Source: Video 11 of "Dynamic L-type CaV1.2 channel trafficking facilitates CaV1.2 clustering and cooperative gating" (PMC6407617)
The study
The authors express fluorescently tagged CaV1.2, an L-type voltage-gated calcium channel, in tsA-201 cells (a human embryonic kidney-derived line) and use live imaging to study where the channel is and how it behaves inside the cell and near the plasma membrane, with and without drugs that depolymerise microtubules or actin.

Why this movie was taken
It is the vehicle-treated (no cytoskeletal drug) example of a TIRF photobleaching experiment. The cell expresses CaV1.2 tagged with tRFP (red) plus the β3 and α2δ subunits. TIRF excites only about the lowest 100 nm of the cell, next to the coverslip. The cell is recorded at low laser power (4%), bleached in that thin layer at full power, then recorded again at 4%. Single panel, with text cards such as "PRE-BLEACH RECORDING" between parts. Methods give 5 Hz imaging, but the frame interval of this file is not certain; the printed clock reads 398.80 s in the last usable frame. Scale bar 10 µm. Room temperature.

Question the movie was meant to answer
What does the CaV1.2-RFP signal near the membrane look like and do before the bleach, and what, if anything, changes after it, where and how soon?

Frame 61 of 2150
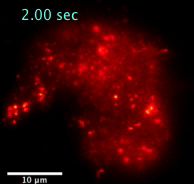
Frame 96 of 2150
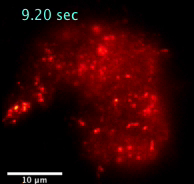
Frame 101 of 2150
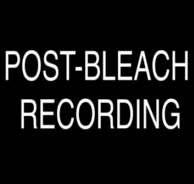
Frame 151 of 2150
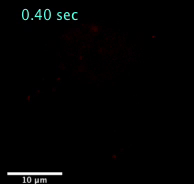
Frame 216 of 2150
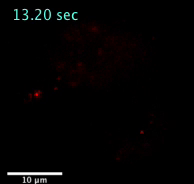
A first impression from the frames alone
Haze returns in one region with a definite inner boundary, while the formerly hazy neck stays nearly dark. Seen: before the bleach, haze runs continuously from the main body through the neck into the lower lobe. Afterwards the main body regains haze up to a curved lower boundary, visible by 43.6 s and kept for minutes. The neck interior beyond it stays almost dark although puncta cross it, and the lobe recovers partly and then falls. Established: freely diffusing membrane or ER protein should tend to even out between connected regions over minutes. Inference: the pre-bleach haze probably had at least two components, a slowly exchanging one seen in the neck (perhaps basal membrane channels) and a replenished or deeper one under the main body (perhaps ER or stray light from the thick cell centre). If so, the notes' one-third recovery of the main-body haze may overstate exchange at the plasma membrane.

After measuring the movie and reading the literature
Diffuse channel glow returns unevenly after bleaching
In the one bleached cell that could be measured, the diffuse glow of calcium channels near the glass came back less in the neck than under the main body, but the neck did recover somewhat, the border was gradual, and the movie's display exaggerates the gap.

The cause could not be tested: this cell has no ER marker, membrane dye, thickness measurement or second TIRF angle, and no other whole-cell bleach movie exists. What can be tested is whether haze returns unevenly, in one cell of one.

It does. As displayed, body haze returns to about 0.31 of its former level and neck haze to 0.11, with the neck lower in 500 of 500 random boxes and times. Restoring a plausible black level of 20 gives 0.42 against 0.28 (493 of 500), and also removing 30 levels of pre-bleach glare gives 0.56 against 0.38 (490 of 500). Pixels equally bright before the bleach end 1.8 to nearly 7 times brighter in the body as displayed. These samples are not independent cells.

The first reader's wording is too strong. The neck reads zero for 20-25 s and then rises, as clipping would give. The displayed footprint starts at 5% of pre-bleach while the paper's mean starts near 20%. With distance from the cell edge matched, body and neck differ little at 60-110 s, and most of the gap opens afterwards. The border is the cell's own concave edge on the left and a 4-5 um gradient across the neck. Body patches on the right side and all outer rims also recover poorly.

The best reading, about even odds, is that patches refill from unbleached channel nearby or above, with more available under the body. Body haze is already present in the first seconds, and the gradient shows no steady broadening. Against it, the gap grows late, and the lobe fades after 150 s, so a change in contact or focus of the lower cell is a serious rival. Neck puncta dim from 86 to 59 after 100 s but stay sharp. The expectation that haze should even out in minutes is weak, since channel diffusion may be slow.

In Fig. 4A, the cyt-D example, one of four cells shown, has a smooth patch that strengthens in place; the vehicle example recovers mainly as puncta. Unbleached Video 1 has haze concentrated in one lobe.

The source paper reports whole-footprint recovery and concentric-band time constants, and assigns diffuse signal to the membrane. The passages read do not discuss regional haze; Fig. S5 and S8 images could not be opened. That geometry and local supply shape apparent recovery is known. What is left is a caution for one cell. Two biochemical components are not demonstrated.

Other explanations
1. Later shape, contact or focus change in the lower cell (about 15%). For: the lobe falls after 150 s and its rim drops from 0.10 to 0.05; median neck punctum amplitude falls from 86 to 59 after 100 s. Against: neck puncta stay sharp (sigma 1.35-1.46 px) and amplitude is then stable at 59-62; body haze does not fall with them. A small lift cannot be excluded without a membrane dye.
2. Display clipping alone (about 12%). For: zero floor, delayed start, 5% v 20% starting level. Against: any constant offset tested, 10-60 levels, leaves neck/body at 0.48-0.80. Tobit fits did not fix offset or rate, so equal kinetics from a lower start are not excluded.
3. Slow lateral diffusion, one haze pool, with recording bleach (about 10%). Connected regions 3-5 um apart need not even out in minutes (inference). Pre-bleach loss was 0.3-0.9%/s with large errors, so the first reader's premise is weak.
4. Pre-bleach glare inflating the neck baseline (about 8%). A halo of 30-43 levels lies 4-8 px outside the footprint at the right edges and in the concavity before the bleach, about 0 after. Removing 30 levels still leaves 0.56 v 0.38.
5. Unequal TIRF illumination or bleach dose (about 5%): known for single-spot TIRF (PMC4550233). A fixed pattern cancels in the ratio, but unequal bleaching would not; untested.

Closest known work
PMC6407617 (opened): nearest. Same cell and assay; whole-footprint and concentric-band recovery. Left as new: only the body-versus-neck haze difference in this one cell.
PMC12709255 (passages opened): simulations of synaptic FRAP in which geometry, local redistribution and inflow set recovery, and continuous bleaching that removes more material leaves an apparent plateau. Same principle; no TIRF, no channel. 
PMC4550233 (passages opened): uneven TIRF illumination and depth-dependent signals; no bleaching. 
PMC4285862 (passages opened): TIRF guide; no regional recovery. 
PMC6135870 (abstract seen; text search gave no FRAP or TIRF match): CaV1.2 recycling, no comparable spatial result found. 
PMC2952625 (listing only, not opened): TRPM8 near-membrane motion. 
The TRP-channel TIR-FRAP papers cited as refs 38 and 39 were not found; an earlier report there is not excluded.

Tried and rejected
Splices: the recording changes steadily and only the text cards are static. Edge-distance confound: reduces the early gap to near nothing at the rim, but leaves a later gap. Advancing diffusion front: half-height shifts from y about 77-84 to 88-90 without steady broadening. Deep light by slower pre-bleach decay: body -0.003 to -0.0065/s, neck -0.006 to -0.008/s, errors overlap, inconclusive. Regional rates: fits unstable owing to clipping and nonmonotonic curves (neck tau 15-72 s), so no rate difference is claimed. Photon-noise estimate of the offset: unusable after clipping and compression. In-focus texture: changing fine structure present on body right (covariance 8.2) and neck (7.0) alike, so it does not identify deep light. ER haze in Video 5: not visible.

